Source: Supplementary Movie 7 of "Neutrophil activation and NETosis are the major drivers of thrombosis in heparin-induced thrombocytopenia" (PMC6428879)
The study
HIT is an immune reaction to the anticoagulant heparin, in which patients' IgG antibodies bind complexes of heparin and platelet factor 4 (PF4). The authors test how these immune complexes act on blood cells, including neutrophils, using patient samples, flow chambers, live imaging and mice.

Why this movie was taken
It belongs to the live confocal imaging of purified human neutrophils under static conditions (no flow). The on-screen label reads "Neutrophils + HIT IgG"; according to the text, such cells also receive purified PF4 and heparin, and no platelets are added. Other movies use normal IgG as a control. Blue is Hoechst 33342 (total DNA); green is Sytox Green (extracellular DNA; the dye does not enter intact cells). Red is probably a CellTracker dye labelling the cells, but this is not stated for the movie. Single panel. The related assay ran for about 5 h at 37 °C; the frame interval, exact duration and scale are not given.

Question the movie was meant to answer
Do neutrophils without platelets change over time when exposed to HIT IgG, PF4 and heparin, and what happens to the DNA signals?

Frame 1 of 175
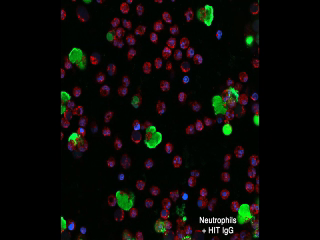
These are human neutrophils, short-lived white cells whose lobed nuclei hold tightly packed chromatin. From other work, HIT IgG bound to PF4-heparin forms immune complexes that cluster the Fc receptor FcγRIIa and activate the cell. Strong activation can lead to NETosis: granule proteases and the histone-modifying enzyme PAD4 loosen the chromatin, the nucleus loses its lobes and swells, the membranes rupture and DNA spills out as an extracellular trap. The movie asks whether the complexes can drive this without platelets. Hoechst shows nuclear shape throughout, while Sytox reports DNA only once the plasma membrane has failed.

Most cells are still intact and resting-looking, with compact, multilobed Hoechst-stained nuclei inside a granular, probably CellTracker-labelled cytoplasm, and no Sytox. A few have a single rounded, faint nucleus that pushes the cytoplasm into a thin rim, which fits chromatin decondensing behind an intact membrane. A minority have already lost their membranes: their Sytox-stained DNA has expanded into clouds wider than a whole cell, some touching clusters of intact neighbours. Small, intensely Hoechst-stained nuclei are probably condensed, dying cells. Because the start of recording relative to stimulation is unknown, this early DNA release could reflect HIT complexes or damage during purification.

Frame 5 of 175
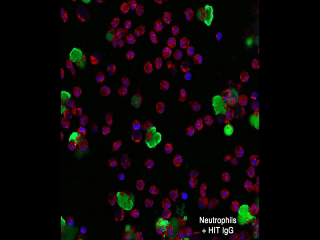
More neutrophils lose their membrane barrier, and their already loosened DNA becomes accessible to Sytox. Broad, smooth, dim Sytox clouds appear in two crowded groups, where pale, swollen nuclei without Sytox had been; a fainter one appears beneath another cluster, over a similarly pale nucleus. This supports the order expected for NETosis: chromatin decondenses inside the cell, then the membrane fails. The weak, even signal probably reflects thinly spread DNA, or dye that is still entering. A partly Sytox-stained cell also becomes rounder and more uniformly stained, as if its remaining nuclear structure is dissolving.

Older Sytox signals dim, but the faint signal that intact nuclei had in the same channel drops at the same moment while their Hoechst is unchanged, so this is an imaging change across the field and not DNA dispersal. Other swollen nuclei stay Sytox-negative, so decondensed chromatin can persist behind an intact membrane. Most neutrophils remain lobed and intact, changing shape slightly. Release is therefore asynchronous. In the companion recording with normal IgG, no neutrophil stains with Sytox this early, which points toward the HIT complexes, although one control field cannot rule out a difference in handling.

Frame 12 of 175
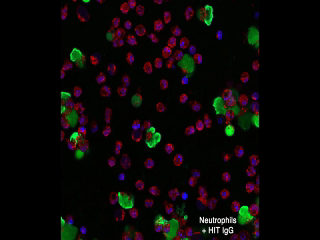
Several more neutrophils have ruptured, and their chromatin expands as it escapes. The clearest is an upper-central cell whose pale, swollen nucleus had pressed the cytoplasm into a rim. Sytox reaches its DNA, which already spreads well beyond the former cell outline by the time it is stained, then brightens with little further growth, leaving a patch of cytoplasm at its edge. The membrane probably held decondensed chromatin under swelling pressure, so its failure lets the DNA spring outward; in other NETosis studies, chromatin swelling itself helps break the membrane.

In the right-hand cluster, a similar nucleus stays Sytox-negative longer, then disappears as a dim cloud emerges beside its leftover cytoplasmic fragments, so rupture may be directional. New clouds also appear in the left-hand cluster and at the upper right edge.

Other swollen nuclei remain enclosed, so the wait before rupture varies widely while release itself is quick. Most cells stay lobed, Sytox-negative and shifting shape, so release, though without platelets, is still limited to a subset.

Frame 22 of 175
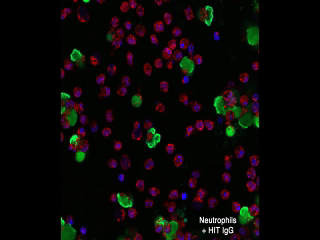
The wave of rupture slows over this interval: I see no clear new release in the centre of the field, and the main change is in DNA already outside its cells. The upper-central cloud draws in slightly and gains a sharper edge, as do the dim cloud beside the right-hand cluster and an older one at lower left. The chromatin may be settling onto the glass or compacting after its initial outward spring. In other work PF4 binds and compacts NETs, which could contribute here, but a small focus shift would also sharpen the edges. A rounded Sytox-positive cell left of centre brightens without spreading, so membrane failure does not always lead to prompt dispersal.

Several swollen nuclei stay Sytox-negative, including those with a thin cytoplasmic rim, so decondensed chromatin can be held for a long time. Lobed neutrophils still change shape, and one appears beside a cytoplasmic fragment at lower right, then shifts around it, showing that much of the population remains alive and motile.

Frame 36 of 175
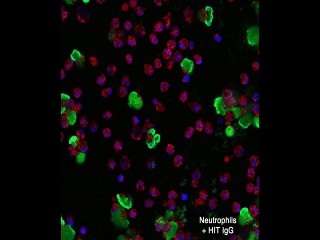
Rupture picks up again, and one cell separates membrane failure from DNA release. The rounded Sytox-positive cell left of centre, which I cited as failing to disperse, abruptly swells to nearly twice its area, then brightens with little further growth, leaving cytoplasmic fragments along one side. Its membrane had already let Sytox in, so something else, probably the remaining nuclear envelope or cell cortex, seems to have held the chromatin until it gave way.

At lower left, a swollen nucleus inside a thin cytoplasmic rim gives way to a broad, dim Sytox cloud, and another cloud emerges in the bottom cluster. A lobed neutrophil below centre instead fades to a small, compact nucleus with weak Sytox, more like another form of death than NETosis. Faint Sytox-stained wisps between cells may be thin DNA or debris on the glass, though focus could contribute. Several swollen nuclei remain enclosed, and most neutrophils stay intact.

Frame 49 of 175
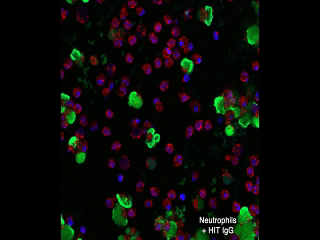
Neutrophils reach DNA exposure here by different orders of events. Below centre, the cell I likened to another form of death now looks more like NETosis: its compact, weakly Sytox-stained nucleus has swollen into a smooth, rounded body, with cytoplasm pushed to one side. To its right, a Sytox-negative cell with a compact nucleus does the same within a few frames as its cytoplasm breaks up. In both, the membrane probably leaks before chromatin finishes decondensing, and the even, dim Sytox suggests DNA still held together. Lower down, an already swollen nucleus instead gains Sytox gradually with little spreading, following the earlier order.

At upper left, a pale nucleus vanishes as Sytox-stained wisps appear around its position, supporting the idea that some wisps are thinly dispersed DNA. Larger clouds emerge along the lower right edge.

Another cell's nucleus enlarges against its cytoplasm at right without Sytox, so new cells are still entering the process, while several older swollen nuclei stay enclosed.

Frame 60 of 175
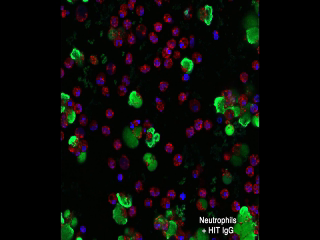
Several neutrophils held at different stages of NETosis now let go of their DNA. Left of centre, a long-enclosed swollen nucleus bursts through one side of its cytoplasmic rim. Its chromatin first appears as a broad, dim Sytox cloud outside the cell, and only later does Sytox also fill a pocket among the leftover cytoplasmic fragments. This strengthens the case for directional rupture, probably at a weak point in the membrane or cortex.

Below centre, the leaky, rounded body stays almost unchanged, then abruptly brightens and expands into two lobes around remaining cytoplasm. This second example of leakage before expansion suggests that an internal barrier can hold back chromatin after the plasma membrane fails.

The nucleus that had recently enlarged at right already spills two faint lobes, overtaking older swollen nuclei that remain Sytox-negative. Time since swelling therefore does not alone set rupture. The leaky cell below it gains Sytox without bursting, while new DNA clouds appear at the lower left and upper right edges.

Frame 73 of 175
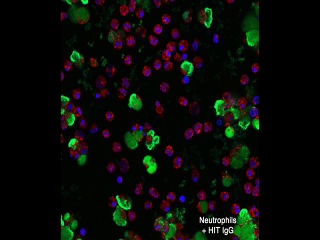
Chromatin decondensation is now visible from its start in several neutrophils. Right of centre, a Sytox-negative cell begins with a compact nucleus; its Hoechst signal spreads and fades until a large, pale nucleus nearly fills the cell, with cytoplasm left as a thin rim. At upper left a lobed nucleus blurs and pales in the same way late in the interval, and in the lower left-edge cluster a compact nucleus begins to fade and broaden. The same DNA is probably spread through a larger volume, likely as histone modification and proteolysis loosen it, while the membrane still excludes Sytox. A lobed neighbour of the cell right of centre stretches its nucleus toward it, then pulls back, so it is still motile.

At upper left, a long-enclosed swollen nucleus finally ruptures. Dim Sytox appears beside the cell first, then fills the pocket among the cytoplasmic remnants, repeating the directional release seen left of centre. That earlier cloud now contracts, while the two lobes at right grow slightly and brighten until they nearly meet. The two-lobed cloud below centre brightens without much further spreading, probably as dye binding catches up. Two leaky, rounded cells toward the lower right still have not burst.

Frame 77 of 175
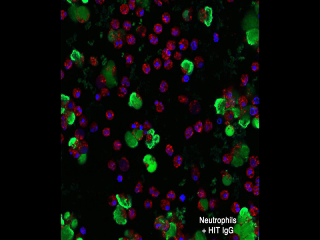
Another long-enclosed neutrophil completes NETosis. At upper left, a cell with a pale, swollen nucleus and its cytoplasm squeezed to one side loses its barrier, and its DNA appears at once as a smooth, dim Sytox cloud more than twice the former cell's length. Granular cytoplasm remains along one flank while chromatin extends both above and below the cell, so the opening was probably wide, or the DNA was deflected between neighbours. Dim, even Sytox again fits loosened, thinly spread chromatin. The movie holds each image for three or four frames, and the rupture falls between two successive images, so it cannot be timed more closely.

The neighbour touching this cloud, whose nucleus swelled only just before, still excludes Sytox, so contact with released DNA has not ruptured it by this first image; each cell probably fails when its own barrier weakens. In the lower left-edge cluster, the nucleus that had begun to pale broadens further behind an intact membrane. The leaky, rounded cells toward the lower right still hold their DNA, and older clouds barely change. A compact nucleus that had only just come into view in the upper-central group is gone again without a cloud, probably a cell passing through the focal plane.

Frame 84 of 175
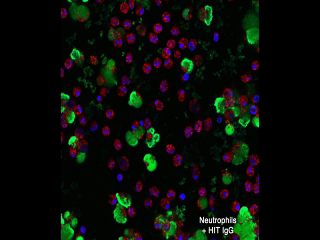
Several neutrophils lose their membrane barrier without a burst. The swollen neighbour beside the newest upper-left cloud goes first: its large, pale Hoechst-stained nucleus vanishes, leaving a smaller patch of granular cytoplasm that then gains weak Sytox. No separate cloud appears, so its chromatin may have emptied into the existing one or out of the focal plane. This cell was lobed shortly before its neighbour burst, so it passed from swelling to leakage much faster than the long-enclosed cells. I argued that touching released DNA did not trigger rupture; the short delay weakens that point, since NET histones and proteases can damage membranes in other work. Two further cells, one in the upper-left group with a swollen nucleus and one in the upper-central group whose compact nucleus loses its Hoechst, take on a first trace of Sytox inside an unchanged outline, so their DNA is exposed to dye but still confined.

In the newest cloud, a rounded upper pocket beside the cytoplasm brightens after the outer DNA, repeating the late staining of earlier directional ruptures. Within the upper left-edge cluster, a Sytox-negative nucleus broadens and fades, so decondensation is still starting in new cells. The leaky, rounded cells toward the lower right still hold their DNA. Sytox-stained wisps between cells become more visible, probably as dispersed DNA accumulates on the glass. Most neutrophils stay intact, and some still change shape.

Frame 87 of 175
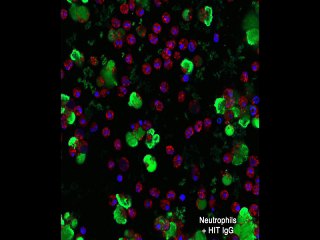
Chromatin release pauses over this short interval, but membranes keep failing quietly. I see no new DNA cloud, and the swollen nuclei in both left-hand clusters, as well as the large one below and to the right of them, still exclude Sytox, so their membranes are still intact around decondensed chromatin. The two newly leaky cells in the upper-left and upper-central groups gain more Sytox within their outlines. The pale nucleus right of centre takes on its own first, very faint Sytox trace without changing size, which suggests that its barrier is starting to leak slowly. The two leaky, rounded cells toward the lower right keep their DNA together, so whatever restrains it has not yet given way.

Among intact cells the clearest change is movement. Left of centre, a small, intensely Hoechst-stained nucleus shifts up beside a neighbouring neutrophil. It probably belongs to a living, crawling cell whose body is partly out of the focal plane. The isolated small, bright nuclei I first suggested were dying are different: they hold their positions and stay compact and Sytox-negative, so whether they are condensed neutrophils or another leukocyte remains open. Other lobed nuclei also rearrange.

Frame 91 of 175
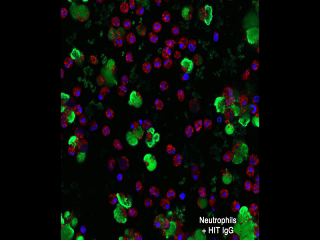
Chromatin release stays paused, but one neutrophil near the top, already leaky, moves a step further. Its Sytox signal had been brighter on one side of the nucleus; it now fills a rounder, more even body beside the remaining cytoplasm, without spreading as a cloud. Probably its last condensed chromatin is loosening, or dye is reaching DNA that had been less accessible, while the nuclear remnant still holds together.

The leaky cells in the upper-left and upper-central groups keep gaining Sytox slowly, and the pale nucleus right of centre keeps its faint trace, so slow leakage with confined DNA is now a common outcome beside the sudden bursts. The swollen nuclei at left and below them still exclude Sytox.

Intact neutrophils keep moving: left of centre, the small, intensely Hoechst-stained nucleus slips beneath its neighbour, supporting its reading as part of a living cell. The neutrophil beside the large swollen nucleus lengthens without Sytox, so close contact with a cell in NETosis has not visibly stopped its shape changes.

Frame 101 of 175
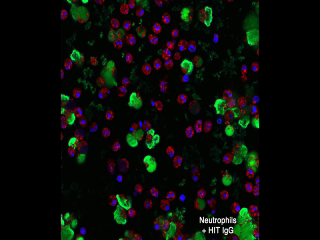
Chromatin release resumes with a neutrophil that bursts without a visible swollen stage. Beside the two-lobed DNA cloud near the right edge, a Sytox-negative cell keeps a nucleus of steady size until one image, then in the next it is replaced by bright, blurred Sytox that extends past the old outline, mixed with granular cytoplasm, and goes on spreading. Unlike the long-enclosed nuclei, this cell probably had little delay between chromatin loosening and barrier failure. The blur suggests that DNA is also spreading out of the focal plane.

The leaky neutrophil near the top becomes much brighter and its DNA body enlarges, still without a cloud. The pale nucleus right of centre gains a little more Sytox while its size and Hoechst hold steady, so its membrane is leaking slowly and progressively around chromatin that was already loosened. The swollen nuclei at left still exclude Sytox.

Intact cells stay motile: near the centre, one neutrophil's small Hoechst-stained lobe shifts to its edge, probably as the cell polarizes, though a second cell sliding out from beneath it would look similar.

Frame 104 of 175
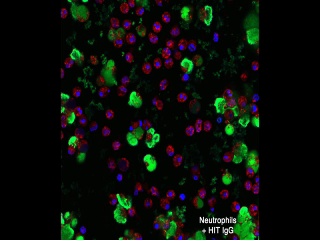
Chromatin release pauses again over this short interval: no new DNA cloud appears, although the latest one near the right edge spreads and brightens further. The pale nucleus right of centre gains slightly more Sytox at unchanged size, continuing a slow rise, so its membrane is leaking with the loosened DNA still held together. The swollen nuclei at left and below them still exclude Sytox.

Living neutrophils continue to rearrange. Toward the upper right, a neutrophil with a compact nucleus disappears from above a small patch of cytoplasm, leaving no Sytox behind. It probably crawled away, detached or left the focal plane rather than releasing DNA. The cell beside the large swollen nucleus, which had lengthened, is now shorter with a more distinct nucleus, so its shape change was reversible, as expected of a living, motile cell.

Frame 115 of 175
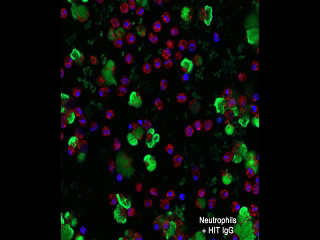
The large swollen neutrophil below and left of centre finally completes NETosis after holding decondensed chromatin since the first frame. Its pale Hoechst-stained nucleus still excludes Sytox in the image before, then is replaced by a dim, two-part Sytox cloud about twice the cell's length, with granular cytoplasm strewn through it. It showed no slow Sytox gain beforehand, so the membrane probably failed abruptly, and pressure from the loosened chromatin drove the DNA out. By contrast, the pale nucleus right of centre goes on gaining Sytox slowly without spreading, so slow leakage neither precedes every rupture nor soon leads to one.

Toward the lower right, a leaky neutrophil's half-domed DNA body briefly looks round and free of cytoplasm, then shows its cytoplasm on one side again. It had alternated in this way before, so this is probably a change of focus or tilt, with the DNA still confined. The swollen nuclei at left remain sealed.

Toward the upper right, the cytoplasmic patch becomes a whole, Sytox-negative cell with a faint nucleus, supporting movement through the focal plane. Most neutrophils remain intact and motile.

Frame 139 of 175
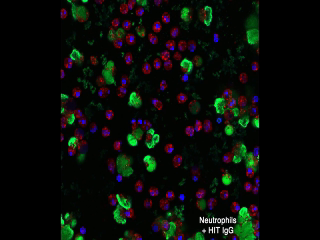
Chromatin release pauses over this longer interval, with no clear new DNA cloud, while DNA released earlier becomes more compact. The latest cloud, below and left of centre, shrinks by about a tenth and brightens in proportion, so its total Sytox stays nearly constant, and the upper-left one that formed around cytoplasmic remnants firms its edge. A steady shrinkage without loss of signal fits recoil or condensation of the DNA better than a focus shift or extra dye binding; PF4 could help condense it, but these signals cannot show that.

New cells are still entering the process: in the bottom cluster, a compact, bright nucleus steadily loses Hoechst intensity and begins to broaden, without Sytox, as expected when decondensation starts behind an intact membrane. The pale nucleus right of centre keeps gaining Sytox at constant size, a slow, progressive leak with the chromatin still restrained. The swollen nuclei at left still exclude Sytox.

Near the centre, an intact neutrophil's nucleus shifts gradually to one end, with cytoplasm at the other, probably as the cell polarizes, though an overlapping second cell is possible. Most neutrophils remain Sytox-negative, so even this late NETosis involves only a subset.

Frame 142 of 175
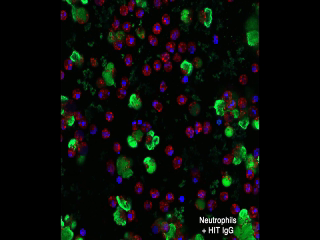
Chromatin release stays paused over this short interval: no new DNA cloud forms, and the clouds already outside their cells keep their shape and brightness. The swollen nuclei at left still exclude Sytox, and the slowly leaking one right of centre holds its size and faint stain, so neither the sealed nor the leaky cells have lost what restrains their chromatin. The neutrophil in the bottom cluster moves furthest: its nucleus grows paler and broader behind an intact membrane, so decondensation is still under way this late.

The leaky neutrophil toward the lower right looks a little rounder, with less granular cytoplasm beside it. It has looked this way before and then reverted, so this is probably a slight change of focus, not escape or further loosening of its DNA.

Intact neutrophils keep remodelling. One in the upper-left group lengthens, and left of centre another shifts a small nuclear lobe to its lower edge, both without gaining Sytox. This late in the recording, these cells still seem alive and motile beside released DNA.

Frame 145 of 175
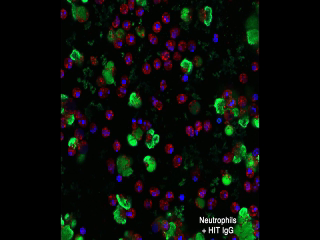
Chromatin release remains nearly paused: no new large cloud forms, the swollen nuclei at left still exclude Sytox, and the slowly leaking nucleus right of centre keeps its size and faint stain. In the bottom cluster, the decondensing nucleus fades and widens further, still without Sytox.

One neutrophil below and right of centre may be starting to leak. The pale haze of Hoechst that lay above its compact nucleus has gone, and a faint Sytox signal begins to take its place, while Sytox-stained wisps beside it look brighter and patchier. The haze was probably loosened DNA that is now reached by dye and thinly spread. The compact nucleus remains and no cloud appears, so it may belong to a second, overlapping cell; a slight focus change could also contribute.

Intact cells keep remodelling. In the trio right of centre, a small Hoechst-stained lobe now sits lower, between two cells, and left of centre a neutrophil's nucleus stretches away from its cytoplasm. Neither gains Sytox, so their membranes still hold; the movement probably reflects crawling or polarization, although overlapping cells could contribute.

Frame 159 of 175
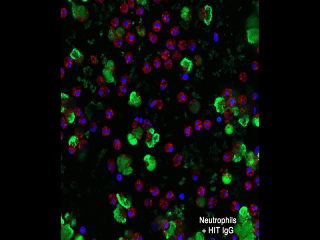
A long-sealed neutrophil now fails at the top of the lower left-edge cluster. Its pale, swollen nucleus loses most of its Hoechst between one image and the next, and at the same moment a Sytox-stained patch appears just beside the cell and brightens; only then does a first, weak Sytox signal enter the cell's own outline. This again looks like directional release, with some loosened DNA escaping to one side and the rest staying in the cell. The other swollen nucleus of this cluster, just below, still excludes Sytox.

In the upper left-edge cluster, another swollen nucleus takes on a slow trace of Sytox at unchanged size, so its membrane is starting to leak; the faint patch to its right is older and does not change. In the bottom cluster, the decondensing nucleus is now large and pale, still without Sytox.

Below and right of centre, the dim Sytox haze grows where the Hoechst haze had faded, supporting slow DNA leakage there. In the trio right of centre, the small Hoechst-stained lobe moves beneath the middle neutrophil, then merges with its outline as that cell's nuclear signal enlarges. It was probably a trailing lobe being drawn in, or another cell crawling underneath. Both options fit living, motile cells, and most neutrophils remain Sytox-negative.

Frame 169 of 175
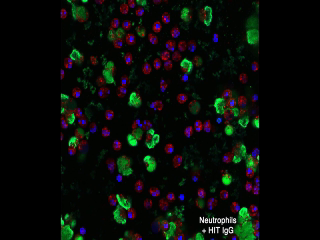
The neutrophil that has just failed at the top of the lower left-edge cluster now stains within its own outline. Its Sytox signal rises steadily and evenly beside the remaining granular cytoplasm, while the patch of DNA already outside it neither grows nor brightens. The first release probably relieved the swelling pressure, and dye is now reaching loosened chromatin that stayed behind, as in the late-filling pockets of earlier directional ruptures. The large swollen nucleus just below remains sealed.

In the upper left-edge cluster, the leaking swollen nucleus gains more Sytox without a distinct outward cloud, so it follows the slow, confined course of the nucleus right of centre. The large, pale nucleus in the bottom cluster still excludes the dye. The haze below and right of centre does not grow, so continuing DNA leakage there is not supported.

At the right edge, Sytox-negative neutrophils shift, and one comes into view beside another, probably by crawling. Most cells still have intact membranes.

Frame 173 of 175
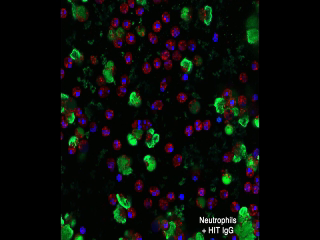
Chromatin release has nearly stopped as the recording ends: no new DNA cloud forms and no further intact neutrophil clearly takes up Sytox. The two newly leaky cells in the left-edge clusters still gain a little Sytox within their outlines. The large swollen nucleus at the left edge and the pale one in the bottom cluster exclude the dye, and the slowly leaking one right of centre keeps its size and faint stain, so decondensed chromatin can stay confined to the end.

Living neutrophils account for most of the visible change. In the trio right of centre, one cell's elongated nucleus rearranges into separate lobes, and left of centre the Hoechst-stained lobes between two touching cells line up in a column. Neither gains Sytox, as expected of cells remodelling or crawling behind intact membranes.

Overall, neutrophils undergo NETosis-like release here without added platelets, but asynchronously and only in a subset. In the companion normal-IgG recording, a comparable field shows almost no Sytox until past the middle and only two stained patches at the end, so the HIT IgG is the likely driver, with the caution that each condition is one field.

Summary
Neutrophils can release their chromatin as extracellular traps: the lobed nucleus loosens and swells, the membranes fail and DNA escapes. Hoechst shows the nuclear change, and Sytox shows when DNA becomes accessible. At frame 1 most cells were lobed and Sytox-negative, but a few nuclei were already swollen and a minority of cells had released DNA. Many of the swollen cells ruptured between frames 5 and 22, often with the DNA spreading well past the cell outline. After a lull, release resumed by about frame 25 and continued, asynchronously, to frame 84. New cells kept entering: several compact or lobed nuclei decondensed between frames 60 and 84, and another between about frames 118 and 159. From about frame 80 several cells leaked slowly and kept their DNA, beside sparse bursts at frames 97 and 115. The last release, at frame 156, was small and to one side of a long-sealed cell, while older clouds contracted. Most neutrophils stayed Sytox-negative to frame 173, and many kept changing shape. The movie contains 51 distinct images, each held for three or four frames; their interval is unknown, so rates cannot be given in minutes.

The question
Largely yes. The neutrophils change over time without added platelets. In a subset, compact Hoechst-stained nuclei become large and pale, then Hoechst is replaced by Sytox as DNA is exposed or spreads outside the cell (decondensation by frame 73; release by frames 12, 60, 77 and 115). The Sytox-stained area more than doubles from frame 1 to about frame 85, then stays level. In the companion normal-IgG recording, a similar field of about 90 neutrophils has no Sytox clouds at the start, almost no Sytox until after frame 100, and two stained patches at the end, covering less than a twentieth of the area seen here. With platelets added, the companion recordings also show more Sytox with HIT IgG than with normal IgG. HIT IgG is therefore the likely driver, though each condition is one field, release here had begun before frame 1, and residual platelets cannot be excluded. The sequence fits NETosis, although no NET marker such as citrullinated histone or elastase is shown.

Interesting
First, membrane leakage and DNA escape can separate. Two Sytox-positive, rounded cells expanded only later (frames 22–25 and 56–60), while the nucleus right of centre leaked steadily from about frame 87 to the end at constant size. The nuclear envelope or cortex may restrain chromatin. Confidence is high for the separation, low for the cause; live lamin, actin and membrane labels would test it.

Second, swollen nuclei waited very different times before their barrier failed: one held from frame 1 until frame 115, while an upper-left cell went from lobed to leaky between frames 70 and 84. Rupture may depend on local membrane or cortical weakness, since DNA often emerged from one side; in PMA-treated neutrophils the rupture site also tends to lie where the swelling nucleus is closest to the membrane (PMC6138659). Confidence is high for the variation, moderate for the direction; fast 3D imaging with cortical perturbation would help.

Third, released clouds contracted for as long as they could be followed. The cloud below and left of centre lost about a quarter of its area between frames 118 and 173 and brightened in proportion, so its total Sytox hardly changed; the one left of centre shrank by about a third between frames 67 and 139. This could be elastic recoil or PF4-driven compaction. Confidence is fairly high for the contraction, low for the cause; z-stacks with and without PF4, after release by another stimulus, would separate these.

